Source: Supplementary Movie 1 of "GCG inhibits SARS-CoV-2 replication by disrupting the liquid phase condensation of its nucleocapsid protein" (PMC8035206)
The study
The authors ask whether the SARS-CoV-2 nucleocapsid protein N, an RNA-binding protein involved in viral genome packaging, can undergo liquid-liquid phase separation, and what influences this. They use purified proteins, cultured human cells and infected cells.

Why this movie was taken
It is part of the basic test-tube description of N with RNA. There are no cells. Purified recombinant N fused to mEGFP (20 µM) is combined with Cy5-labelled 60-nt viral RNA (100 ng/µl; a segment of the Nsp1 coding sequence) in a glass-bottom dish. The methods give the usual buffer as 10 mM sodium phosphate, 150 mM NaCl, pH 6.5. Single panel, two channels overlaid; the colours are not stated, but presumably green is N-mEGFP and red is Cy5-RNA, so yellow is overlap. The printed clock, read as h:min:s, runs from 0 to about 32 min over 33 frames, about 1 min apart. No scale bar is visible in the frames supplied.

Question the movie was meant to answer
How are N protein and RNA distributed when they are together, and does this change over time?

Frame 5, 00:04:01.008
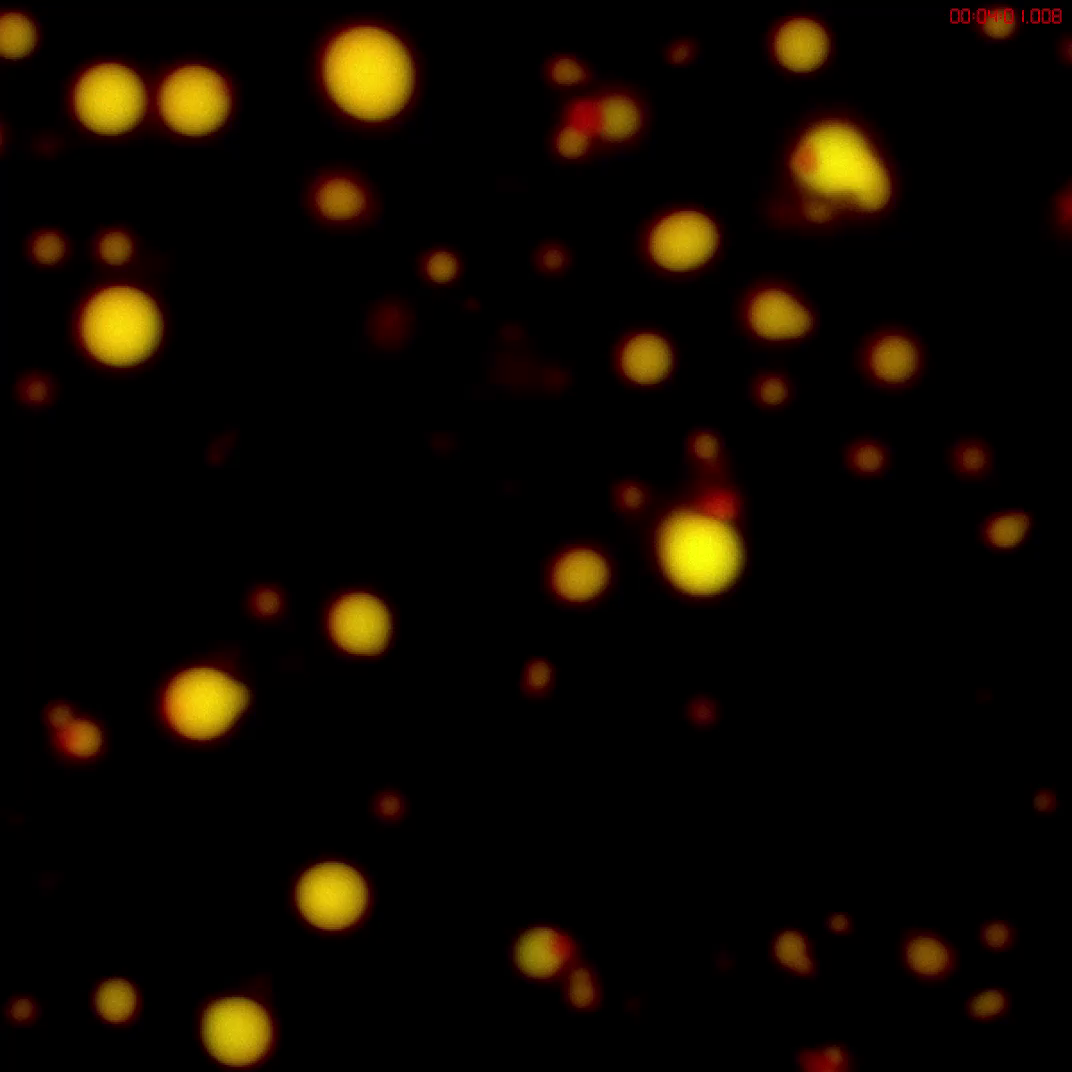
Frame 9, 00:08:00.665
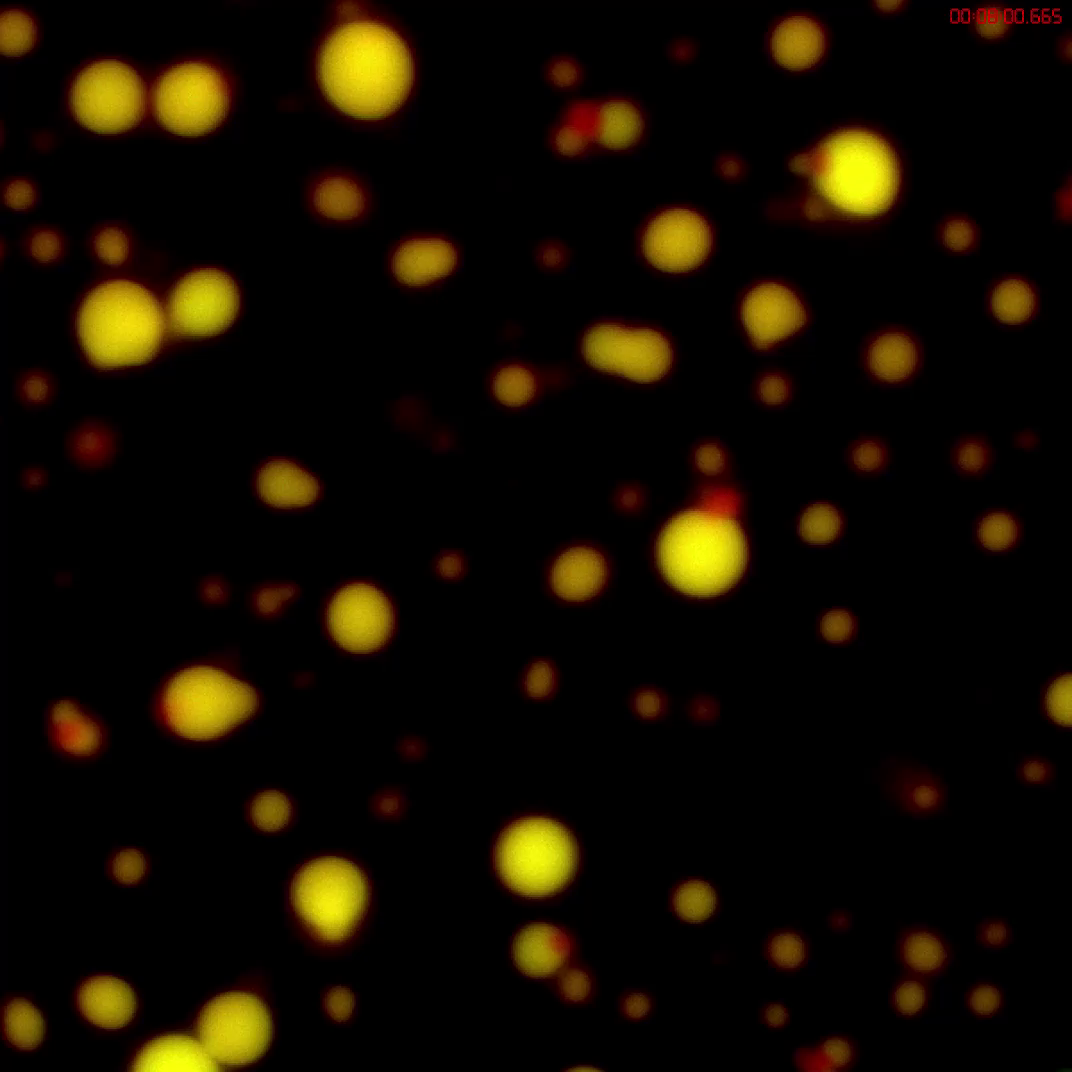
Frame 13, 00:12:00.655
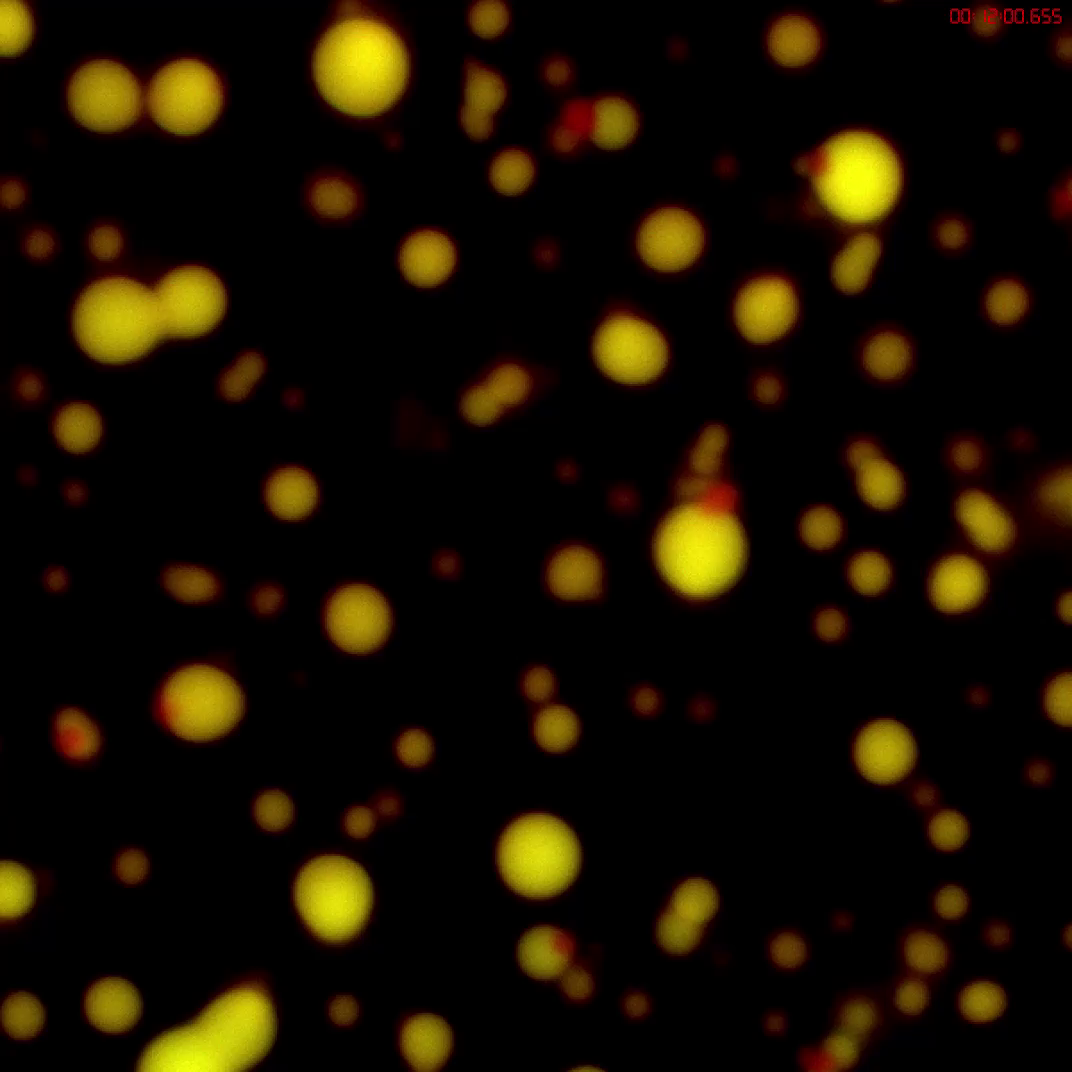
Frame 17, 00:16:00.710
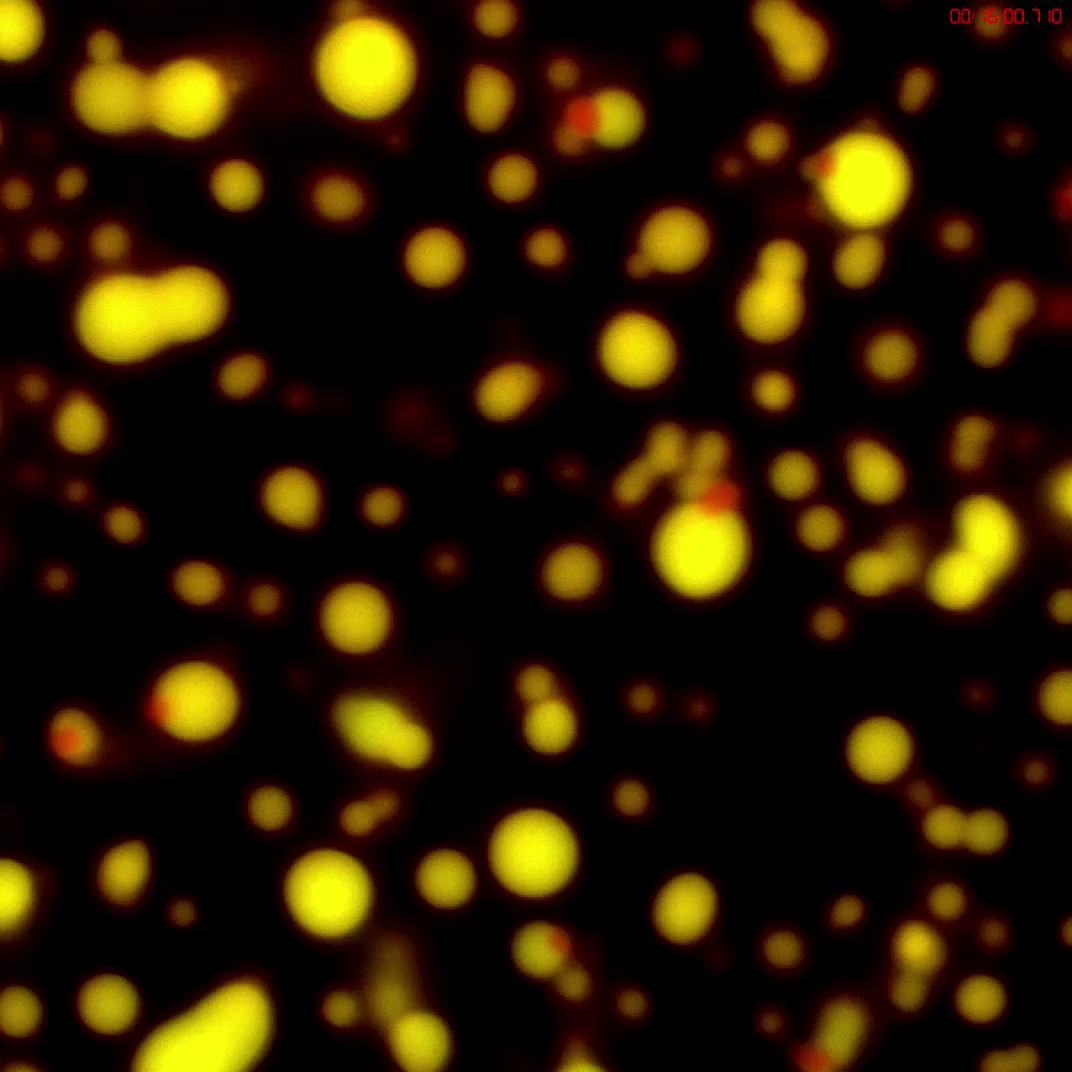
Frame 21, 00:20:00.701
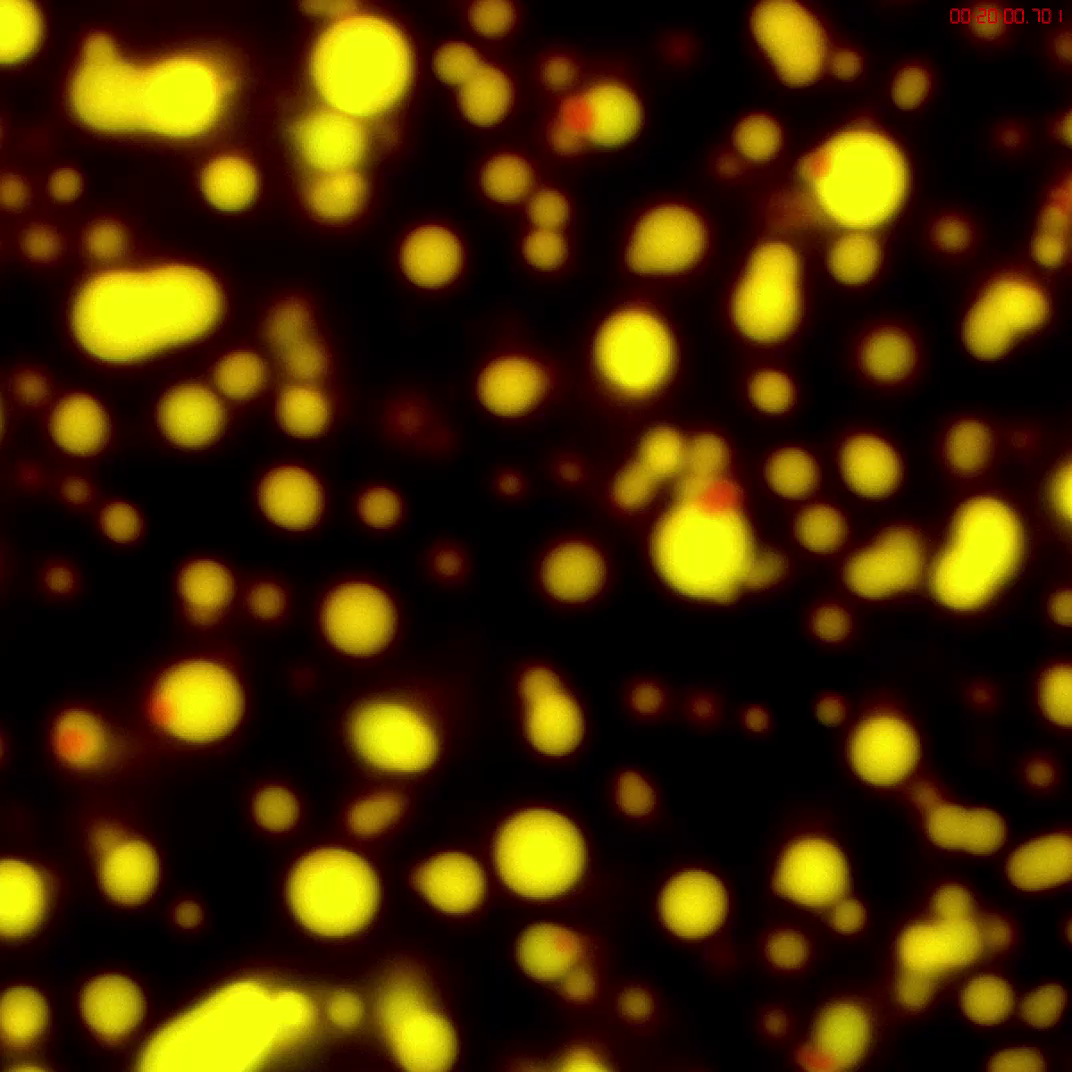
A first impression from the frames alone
The same host droplet takes up later partners progressively more slowly. In the frames, this host joins a near-equal neighbour at frames 2-3 and is a smooth oval by frames 4-5. A much smaller bud appears at frame 17, still makes a cone at frames 19-21, and is smoothed only by about frames 23-24. A chain of two tiny droplets that appears below it at frame 27 still hangs by a thin neck at frame 33. If viscosity and tension were constant, smaller partners should be absorbed faster, so the order is the reverse of what size predicts. Inference: N-RNA material, or its surface, may stiffen with age, or droplets that spent longer in suspension may arrive less fluid. Poor contact, contact at different heights, or grip on the glass could give the same order, and there is only one host.

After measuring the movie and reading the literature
Viral protein-RNA droplets merge more slowly with time
In one half-hour test-tube movie, droplets of the coronavirus nucleocapsid protein and RNA that touched late usually rounded up several times more slowly than those that touched early; whether the material itself thickens with age was not tested.

First, the limits. The cause was not tested: these files hold no z-stacks, timed FRAP, tension measurements or dark controls. Selecting fusions independently in the RNA channel showed no trend (rho -0.20, n=30), and no other movie clearly repeats the result.

The SARS-CoV-2 nucleocapsid protein N condenses with RNA into droplets, and fusion is taken as a sign that they are liquid. The first reader saw one host absorb three successive partners ever more slowly. That sequence is real. The first partner was drawn into an oval within about two minutes, the second took about seven to smooth, and a chain arriving at frame 27 still hung by a neck at the end. But the first partner was not near-equal in size and the chain was not tiny.

One host proves little, so I followed 45 fusions in this movie. Median neck-filling rate fell from 0.77 per minute before frame 11 to 0.12 after frame 22 (rho -0.64). It is a shift with exceptions: 12 of 20 fusions through frame 16 were fast, against 6 of 25 later, and two of the six earliest were slow. Partner size does not explain it, and three outline levels agree.

The field also becomes crowded and hazy, and both go with slow fusion. Holding haze, sharpness, partner brightness, density and size still left a trend (partial -0.50, p=0.0015, n=45). These are flat-image proxies, so contacts at different heights remain possible.

Ageing of the material is my leading inference, at about even odds. Seven recently settled hosts were slow late in the movie, which speaks against grip on glass. Against a simple shared clock, slowing within individual fusions was only suggestive (12 of 16, p=0.08), and early- and late-started fusions did not differ (p=0.13). In Movie 7, the only comparable movie, the raw trend is not significant (n=13) and follows time on the glass better than clock time. Light damage cannot be separated.

I found no fusion rate against time in the paper's searched text, Figs 1, 3 and 4, or Supplementary Fig 4. Its FRAP reaches about 65% at three minutes. Maturation of N-RNA droplets is already reported by FRAP with a 17-mer RNA (PMC7820290). What remains new is a fusion-rate time course with a 60-nt RNA, in one movie. Trap-driven fusion of droplets aged 2, 15 and 30 minutes in the dark, away from glass, would decide it.

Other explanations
1. Crowding and contacts at different heights. For: haze and local density rise with time (rho 0.65, 0.81) and go with slow closure (-0.57, -0.53). Against: neither keeps a significant effect once time is held (haze -0.26, p=0.09; density -0.02), while time keeps one. 2D proxies cannot exclude it; the intended low-haze subset came out empty (n=0). Not tested by z-stack. About 0.25; likely contributes to the stalled chain.
2. Time on the glass (wetting, grip). For: Movie 7 residence rho -0.59; main movie raw residence rho -0.46. Against: main movie residence given time -0.16, p=0.28; time given residence and size -0.60. About 0.1.
3. Light damage or cross-linking: confounded with the clock. Seven recently settled late hosts were slow too, but may have been exposed above focus. No dark control. About 0.1.
4. Display, saturation, threshold: green pixels at 250 or more rise 0 to 9%; blooming should fill necks and speed apparent closure, and three outline levels agree; the failed red detection keeps it open. About 0.05.
5. Partner size: not the driver here (rho with time -0.10).

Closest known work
Nearest: PMC7820290 (passages read). Same: N + 17-mer RNA droplets, RNA mobility falls with incubation, 'mature over time'; N + viral RNA droplets fuse slowly. Differs: FRAP, not fusion; other RNAs; no fusion rate against time in passages read. Left as new: a fusion-rate time course within 32 min with 60-nt RNA.
PMC8553124 (passages read): N-polyC fusion 90 ± 30 s; N + long viral RNA solid-like, no fusion; no trend with age in passages read.
PMC12381204 (passages read): N + 1-1000 RNA 192 Pa·s, viscoelastic; beads tracked from 1 h; no ageing series seen.
PMC9371935 (passages read): N + 1 kb RNA clusters shrink about 15% by 20 h; different scale.
PMC11180338 (passages read): phosphorylation; no ageing series found.
Not opened, abstract openings only: PMC8514506, PMC10226127, PMC8510580, on viscoelastic fusion and condensate ageing in general.

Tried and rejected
Independent red-channel detection: no trend (rho -0.20, n=30); my guess that red halo and saturation cause this is untested. Low-haze, sharp-edge subset: no events selected, so uninformative. Host residence as sole cause: not supported in Movie 1 but favoured in Movie 7. Start time of fusion with late-stage windows: rho -0.19 (p=0.13), against clock -0.59; windows share events, so p is optimistic. Late young hosts in Movies 12 and 7: n=2 and n=1, unusable. Movie 12 and Movie 7 partial correlations are not counted as repeats because raw correlations are not significant. Several related tests were run without correction.

